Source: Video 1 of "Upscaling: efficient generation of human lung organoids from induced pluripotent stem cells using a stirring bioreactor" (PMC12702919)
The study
The authors derive free-floating lung organoids from human induced pluripotent stem cells (iPSCs), without extracellular matrix gel, and compare manual culture in ultralow attachment plates with culture in a membrane-stirred tank bioreactor.

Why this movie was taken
It documents the manual version, using iPSC line #1 (SCTi003, commercial). In the standard protocol, 2,500 cells per well form embryoid bodies over 4-5 days, and lung differentiation medium (with FGF7, FGF10, ATRA and CHIR-99021) is then added. Continuous live imaging began 10 days after plating and ran for a further 96 h. It is a single-panel, transmitted-light view with no fluorescent marker described; dense, thick material looks dark. Frame interval, objective and scale are not given for the movie, and many frames in the file are repeats.

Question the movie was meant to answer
How do the shape, size and outline of the cultured structures change, if at all, over these four days in manual culture?

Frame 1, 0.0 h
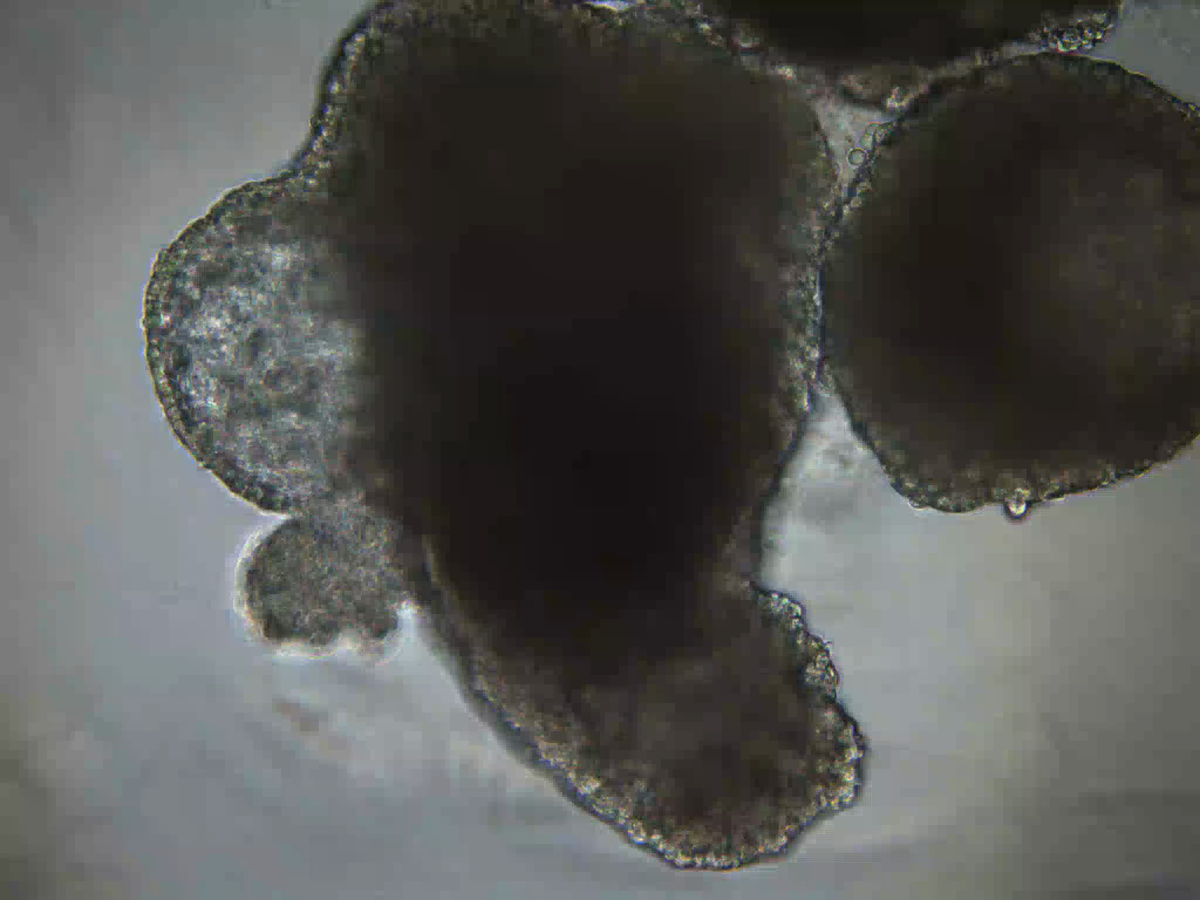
These are lung organoids grown from human iPSCs: free-floating masses in which cells hold together by adhesion to one another and the matrix they secrete, with no surrounding gel. In the embryonic lung, FGF10 draws epithelial buds outward and FGF7 favours epithelial growth and cyst-like swelling, while retinoic acid and Wnt signalling (raised here by CHIR-99021, a GSK3 inhibitor) support lung fate and progenitor growth. The movie tests whether tissue exposed to these cues keeps remodelling its shape from day 10 onward.

The tissue is already well past the simple embryoid-body sphere. The largest organoid is lobed, with a tapering extension, a rounded translucent dome and a small granular bud or attached aggregate beside the dome. The dome transmits light through a mottled interior bounded by a thin rim, so it is probably a fluid-filled cyst, though thinner solid tissue could look similar. Elsewhere the cores are too thick to see through; their darkness cannot separate dense living tissue from dead cells. A paler cellular layer, possibly epithelium, edges most lobes, smooth in places but knobbly along the extension, where cells may be loosening or shedding. Rounder neighbours press against the main organoid, so some of its lobes may come from earlier fusion rather than budding.

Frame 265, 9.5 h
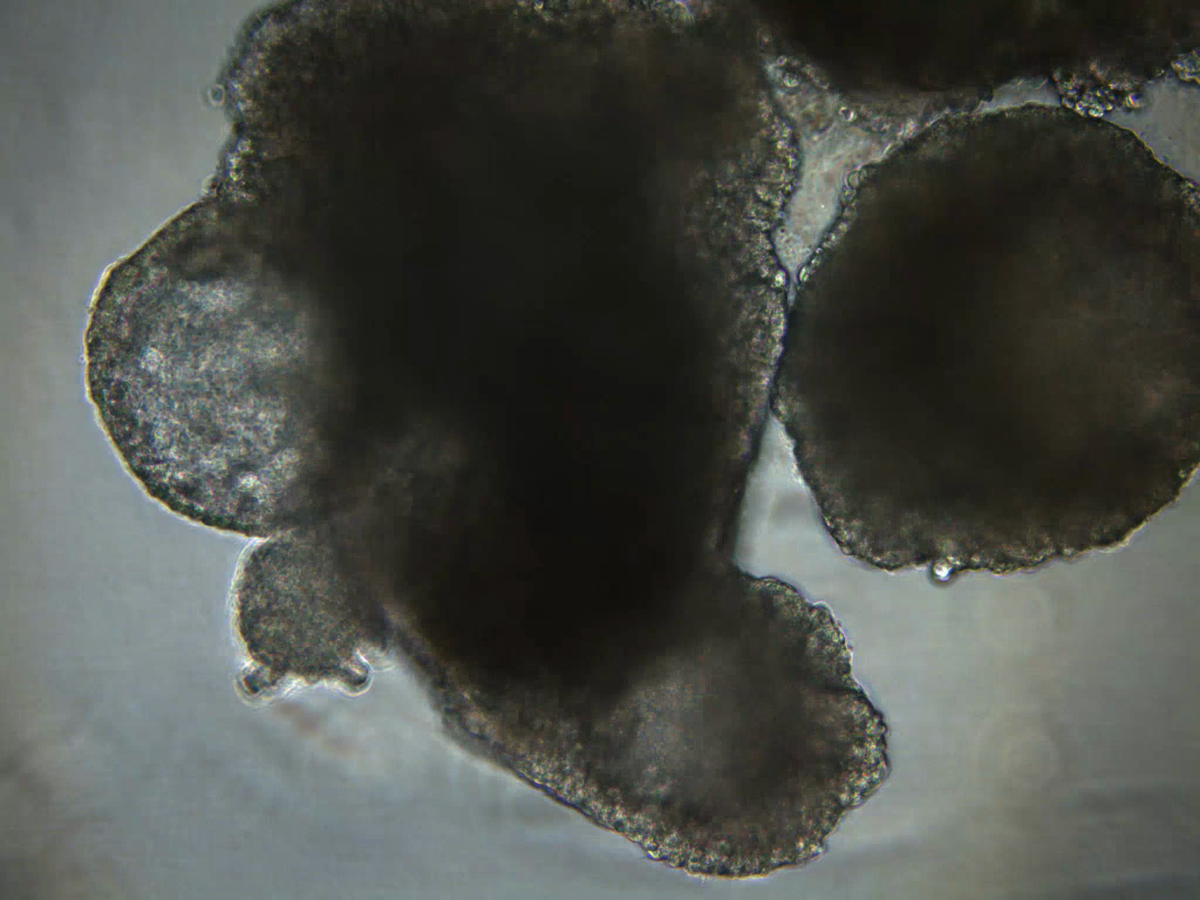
The main organoid is remodelling locally rather than simply enlarging. Its tapering extension becomes broader and rounder at the tip, the notch at its base sharpens, and a paler patch appears inside within the first few hours and persists; a fainter one follows in the body near the dome. Because only these regions lighten, overall illumination is an unlikely cause. Fluid collecting in a lumen could explain both, as could tissue thinning or a slight tilt. The dome keeps much the same size, so it shows no clear swelling.

The small granular bud pushes out short, rounded knobs from its free edge, which change shape between frames. These are probably blebs or loosening cells, too small and changeable to call branching. Much of the outline's displacement is whole organoids moving: they drift together, and at 5.0 h the main organoid turns slightly within minutes, swinging its extension toward the neighbour while the opposite end moves the other way. Both pale patches are already visible before this turn, so it did not create them. The round neighbour stays in contact, but a gap opens along part of the boundary, so these two organoids are touching without visibly fusing.

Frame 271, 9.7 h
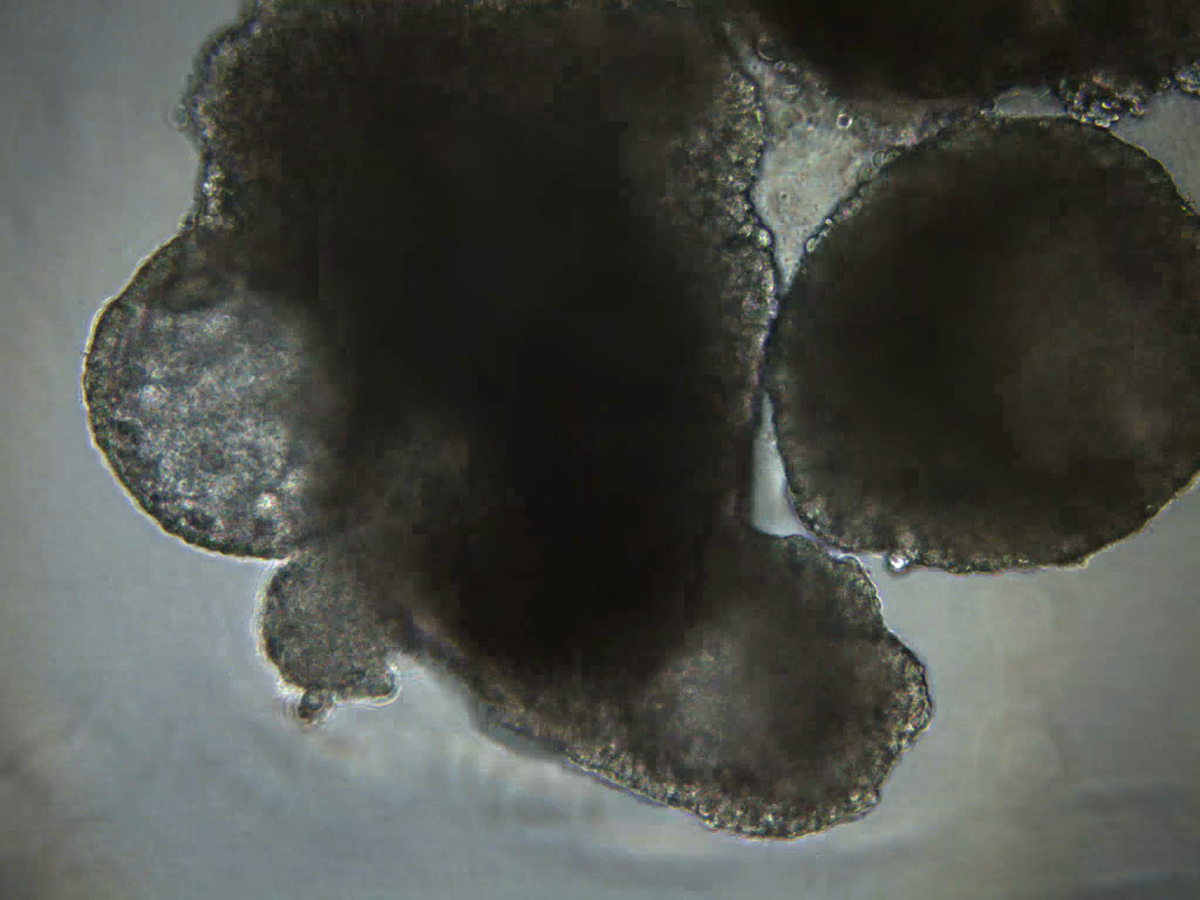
The main organoid swings almost as one rigid body within minutes, carrying its extension toward the round neighbour while its opposite end shifts the other way. Growth or tissue folding would be far too slow, and the lobes largely keep their shapes, so this is probably passive turning of a free-floating mass, driven by moving medium, a disturbance of the plate or the sudden release of a contact.

The neighbour seems to turn in the opposite sense, judging by the small bleb at its lower edge. The two may be rolling against each other, perhaps with weak adhesion at the contact. The extension's shoulder now nearly meets the neighbour, narrowing the gap to a pocket, so the earlier gap reflected position rather than a lasting separation. This brings surfaces together, but both outlines remain distinct and no fusion is visible.

The pale patch travels with the extension, confirming that it belongs to the tissue. The granular bud also moves with the body, so it is firmly attached; its knobs change shape again.

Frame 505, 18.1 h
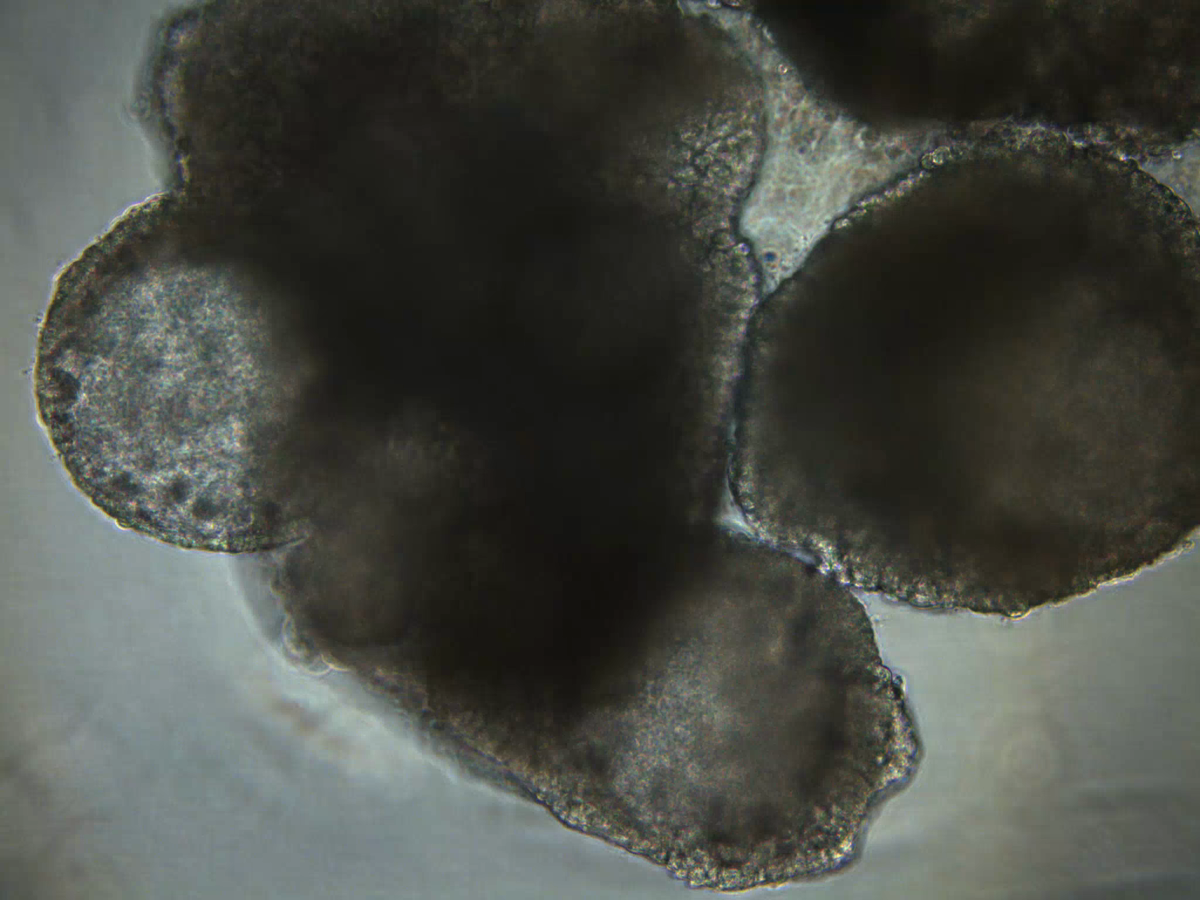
A rounded lobe swells out of the main organoid beneath the dome and covers the small granular bud, while contact with the round neighbour tightens. The pale patch behind the bud enlarges until about 16 h, and the dark, curved border in front of it creeps across the bud. Between about 16.0 and 16.9 h the bud's remaining granular outline gives way to this border, and by 18 h a low, smooth-rimmed shoulder with a few blebs stands in its place. A filling lumen would push out such a lobe. The bud was therefore probably overlapped, flattened or pushed to another depth rather than drawn in, though merging cannot be excluded; a faint translucent edge beside the shoulder may be its displaced remains. The dome's rim also comes to overlap the body, so slow rolling may contribute.

The pocket between the extension and the neighbour nearly closes by about 14 h. The neighbour then flattens along the main organoid and loses its circular profile, suggesting adhesive spreading or crowding, but a boundary persists. The dome bulges slightly farther and its interior looks more even, while the extension's pale region broadens. Lumen swelling could explain both, though rolling could contribute.

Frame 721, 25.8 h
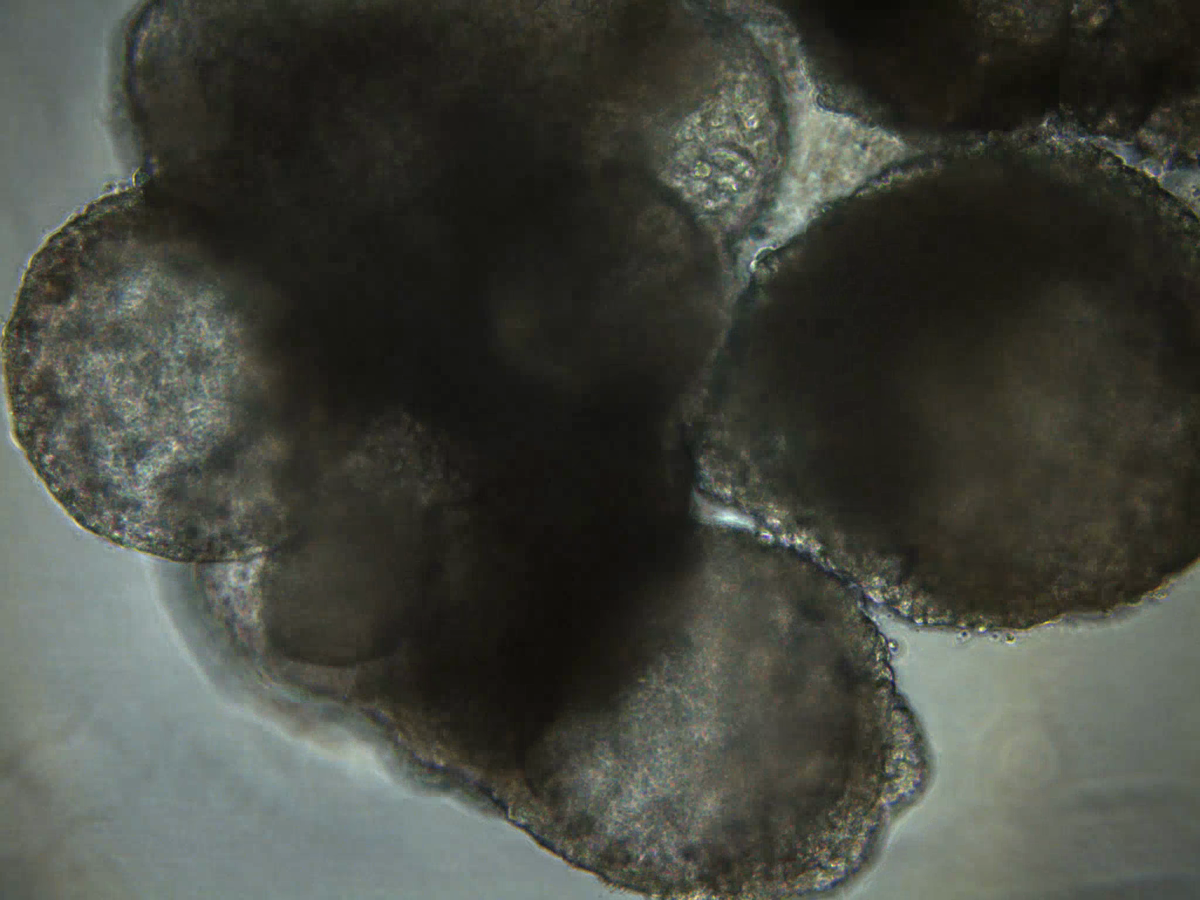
The main organoid is becoming more cystic, with rounded, paler compartments emerging in several places while its overall lobed plan persists. The most striking forms inside the dark core: a nearly circular, slightly paler lobe, faint near 19 h, has a clear curved border beside the neighbour by 25.8 h. The extension swells gradually into a rounder lobe: its pale region broadens, gains a curved inner border and leaves the knobbly cells as a thin cap. Facing the neighbour, a granular patch opens into a translucent bulge holding rounded cells or vesicles beneath a smooth rim. The dome enlarges modestly, although dark patches spread through its lower interior. Fluid secretion into lumens would explain these changes; human fetal lung expands its lumens by chloride-driven fluid secretion (PMC4766410). Slow rolling could also expose thinner tissue.

Below the dome, the last blebs disappear by about 21 h, and the lobe that covered the bud becomes distinct as a smooth dense lobe inside a paler outer layer. This could be a separating cyst wall or overlapping lobes, so the bud's fate remains unresolved. The neighbour presses closer and the contact edge blurs, but overlap could do this without fusion.

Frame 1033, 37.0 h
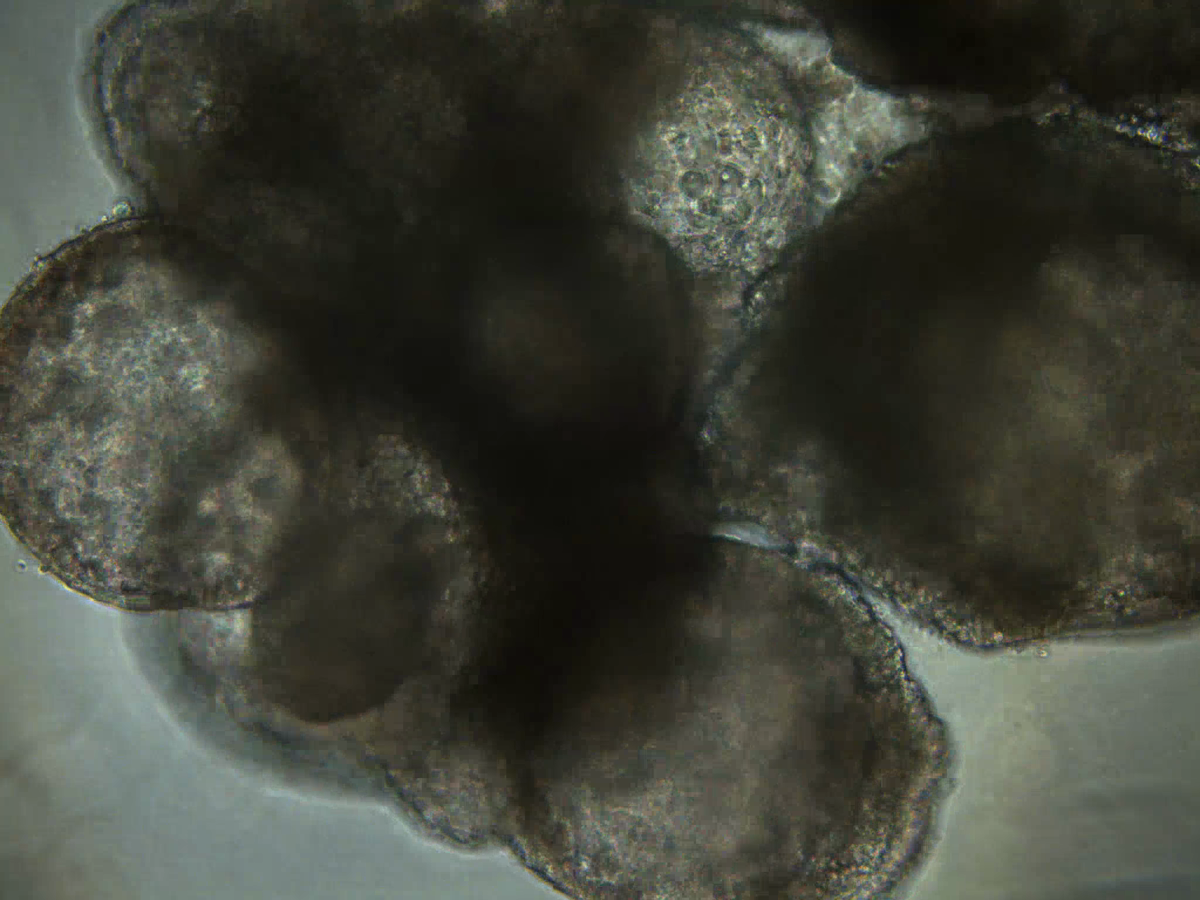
The main organoid keeps swelling as a set of rounded lobes, gradually and without another abrupt turn. The dome and upper shoulder push outward on one side while the extension broadens on the other; this opposed spread favours real expansion over drift. The change is clearest in the bulge facing the neighbour, which roughly doubles its pale area and fills with fine granules and round bodies, perhaps vacuoles or cells shed into a lumen. Fluid accumulation and growth may both contribute, but this view cannot separate them. The core lobe stays much the same width, yet its rim sharpens and its pale centre stands out from a darker surround, as in a cyst bounded by a thicker wall. The dome grows only slightly, while small pale patches appear within its darker lower part.

A notch sharpens between the extension and the lower body, and the extension's knobbly tip smooths into a more even curve, as a stretched or tensioned epithelium might. The dense lobe below the dome becomes rounder and more distinct inside paler tissue; its blurred outer edge lies at another depth, so overlap remains possible. The neighbour also enlarges and lightens. Its outline and a narrow slit persist, so contact still has not become clear fusion.

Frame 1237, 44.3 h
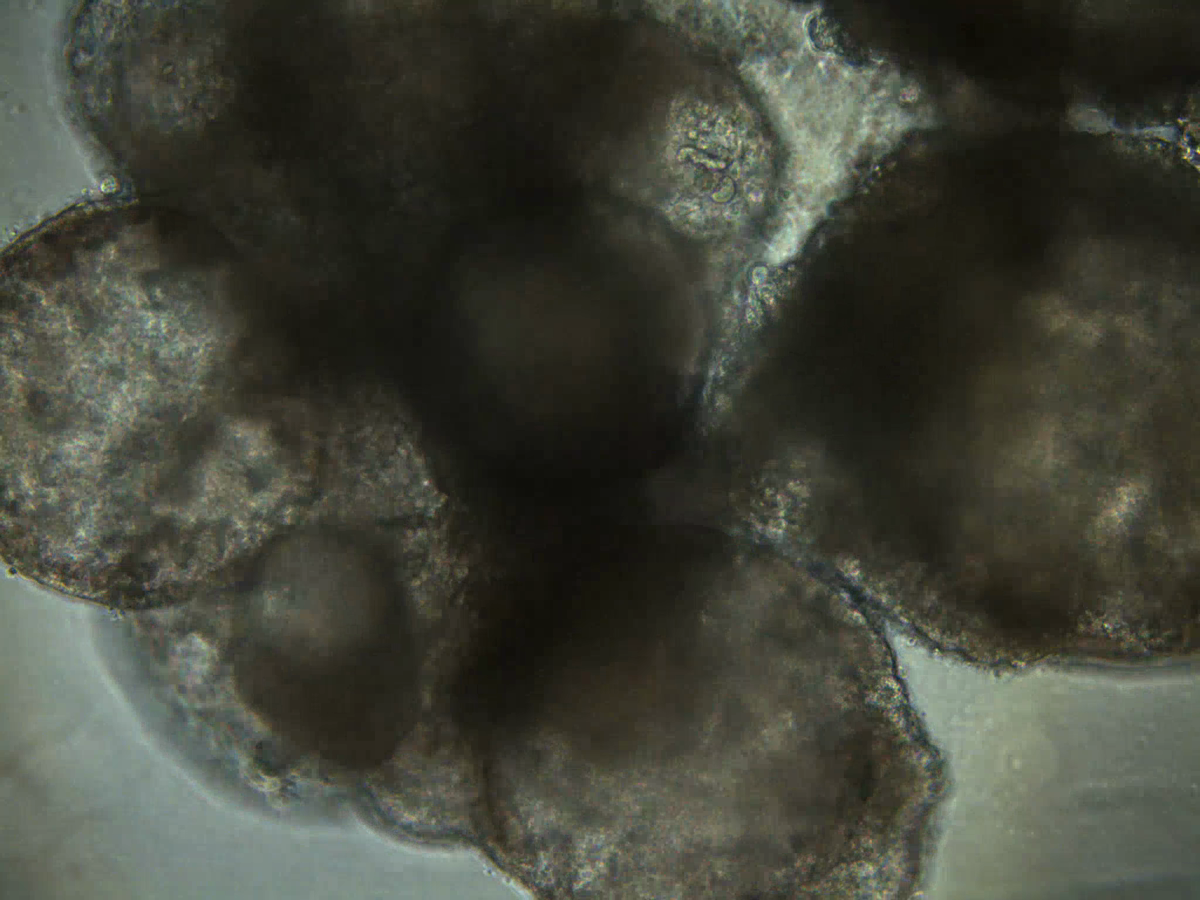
The compartment facing the neighbour swells until about 39.5 h and then deflates within roughly an hour, while the main organoid's larger lobes stay near their places. Its outer wall retreats, its pale area shrinks and its rounded bodies crowd into a smaller cluster, leaving a wider gap. This favours fluid over growth as the main source of the earlier swelling. Pancreas organoids likewise inflate, suddenly collapse and expand again (PMC7903752), and models of them assume the wall ruptures at a critical pressure; something similar is probable here, although no tear is visible and a local roll could hide part of the compartment. It does not clearly refill by 44.3 h.

The adjoining core lobe does the opposite: it widens by about a tenth and its pale centre broadens within a dark rim, so this lumen, if it is one, keeps filling independently. The dense lobe below the dome gains a rounded pale zone that persists, perhaps an opening lumen or a change in overlap. A knobbly cluster grows at its outer edge by 40.0 h, then blurs, so shedding, contraction or a change of depth are all possible. The slit between extension and neighbour closes, tightening contact, but their boundary remains.

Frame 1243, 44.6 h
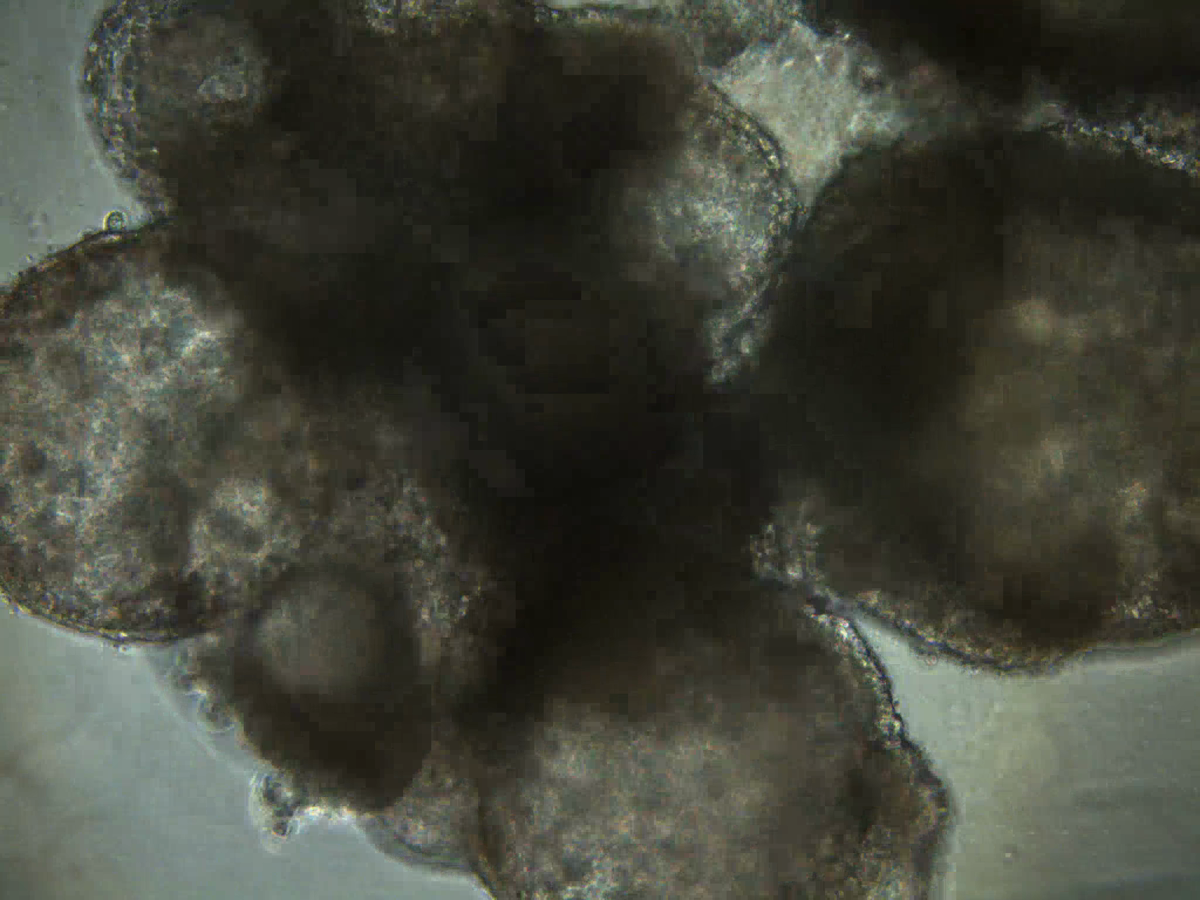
The main organoid shifts abruptly, within minutes, and then largely settles, so this is probably a passive tilt or roll of the floating mass, perhaps after a plate or medium disturbance, rather than growth. The dome and dense lobe move together while the upper shoulder shifts inward. Sharpness also changes across several lobes, so part of the difference is focal depth. The core lobe loses its pale centre and round rim in the same step, leaving a darker mass without a clear outline. Sudden fluid loss could do this and jolt the tissue around it, but the dome, dense lobe and extension all shift the same way instead of closing in on the core, which favours a roll.

The compartment facing the neighbour now abuts it, narrowing the gap, and its round bodies give way to a granular patch. Neither rapid refilling nor bursting is needed to explain this. The dome keeps its outline and mottled interior, with a pale ring around a darker centre now clearer, perhaps a small cavity or fold.

Beside the dense lobe, the translucent outer layer shows much less, and blebs stand out at its edge. Sudden fluid loss is possible, but rolling is simpler.

